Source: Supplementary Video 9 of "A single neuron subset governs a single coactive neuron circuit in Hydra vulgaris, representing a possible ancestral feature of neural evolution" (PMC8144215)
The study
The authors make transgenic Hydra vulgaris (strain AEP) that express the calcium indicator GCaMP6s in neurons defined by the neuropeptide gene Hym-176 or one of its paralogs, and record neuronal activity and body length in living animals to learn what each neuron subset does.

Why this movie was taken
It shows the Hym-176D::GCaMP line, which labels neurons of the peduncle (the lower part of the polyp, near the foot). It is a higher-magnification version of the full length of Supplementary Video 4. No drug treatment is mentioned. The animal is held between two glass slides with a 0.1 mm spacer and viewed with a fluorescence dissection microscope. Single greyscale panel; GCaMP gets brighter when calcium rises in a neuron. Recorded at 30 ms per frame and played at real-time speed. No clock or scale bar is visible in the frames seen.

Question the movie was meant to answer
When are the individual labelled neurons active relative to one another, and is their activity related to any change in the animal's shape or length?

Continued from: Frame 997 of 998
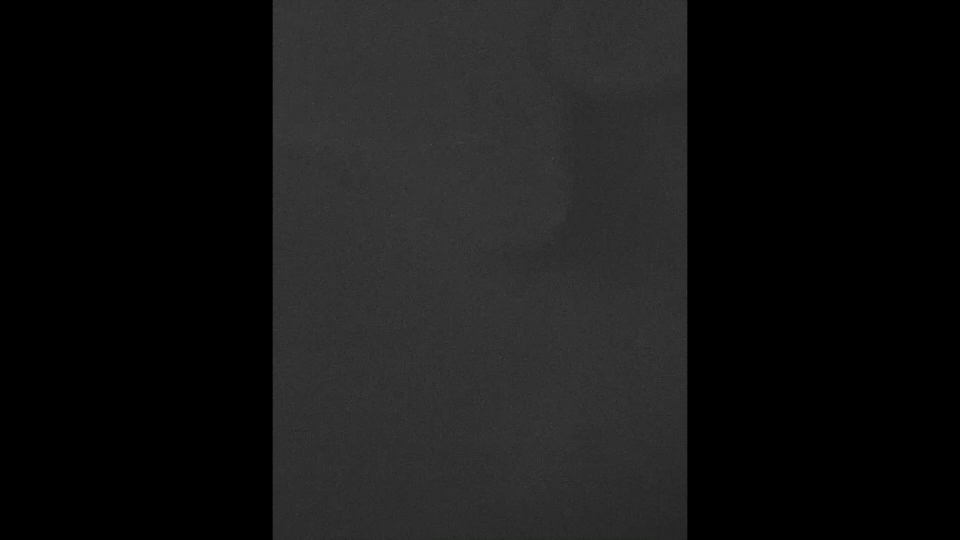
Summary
The *Hydra* peduncle is a tube whose ectodermal muscle shortens it and whose nerve net can pace that muscle. At the start, Hym-176D neurons were quiet and the stalk extended. They then fired together in nine calcium pulses, starting near 2.1, 6.8, 9.8, 12.3, 14.0, 15.9, 18.1, 20.8 and 23.9 s. Intervals shortened from almost 5 s to under 2 s, then lengthened to 3 s, as expected if a pacemaker sped up and then lost drive. During the first contraction the foot's rim peeled away around a faint central patch; the second pulled the foot free, left the patch behind, and gave the largest step, about three times the first. From the third pulse on, each step was smaller. The labelled peduncle compressed, and tissue above it shortened too. From about 19 to 21 s, with pulses still coming, the lobe-facing side began to slide back and the labelled cells spread apart. After the ninth pulse calcium sank to near background by about 28 to 30 s and the lengthening spread across the stalk, consistent with muscle relaxation and elastic recoil.

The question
The movie answers the first part clearly: the labelled neurons that could be followed, including the isolated upper neuron and side pair, rise within roughly 0.15 s of each other in each pulse where timing could be measured. Frame 1 shows quiet; frames 255, 351 and 427 show shared activity; frame 997 shows near silence. Faster sequences and dim cells remain untested. The second part is answered well as a correlation. Each discharge is followed by shortening, large early and small late, and calcium starts to rise about 0.1 to 0.2 s before the tissue moves, so movement is unlikely to trigger firing. The low-magnification view of the same recording shows the whole body shortening to roughly half its length and bulging, with the peduncle later re-emerging as a narrow stalk while the column stays short. In a companion recording of procaine-treated Hym-176B animals, shared pulses continue with little contraction, so rhythmic firing in that related line does not need large movements. A shared upstream driver remains possible.

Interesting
First, the rhythm accelerates and then slows. This could reflect pacemaker excitation followed by fatigue or inhibition. I am confident of the pattern in this one burst, but not of its cause. Timing many bursts with electrical recording would test it.

Second, later pulses still light the group but produce little movement, and the peduncle starts to lengthen before firing ends. Muscle may be near its shortest length, coupling to muscle may weaken, or longer gaps may let it relax more than a pulse restores. I am confident of the smaller steps and fairly confident of the early lengthening, though tilt of the stalk could contribute. Imaging calcium in neurons and ectodermal muscle together, in less confined animals, would separate these.

Third, the foot lets go during the burst. Its rim peels first and a patch stays at the old attachment site, as expected if contraction detaches the basal disc and leaves adhesive behind, which is how *Hydra* is thought to release (PMC9589958). The separation is clear; the nature of the patch is a guess, and fluid expelled from the foot is an alternative. Staining the glass for adhesive afterward, and silencing or ablating Hym-176D neurons, would test what the patch is and whether these neurons help detach the foot.

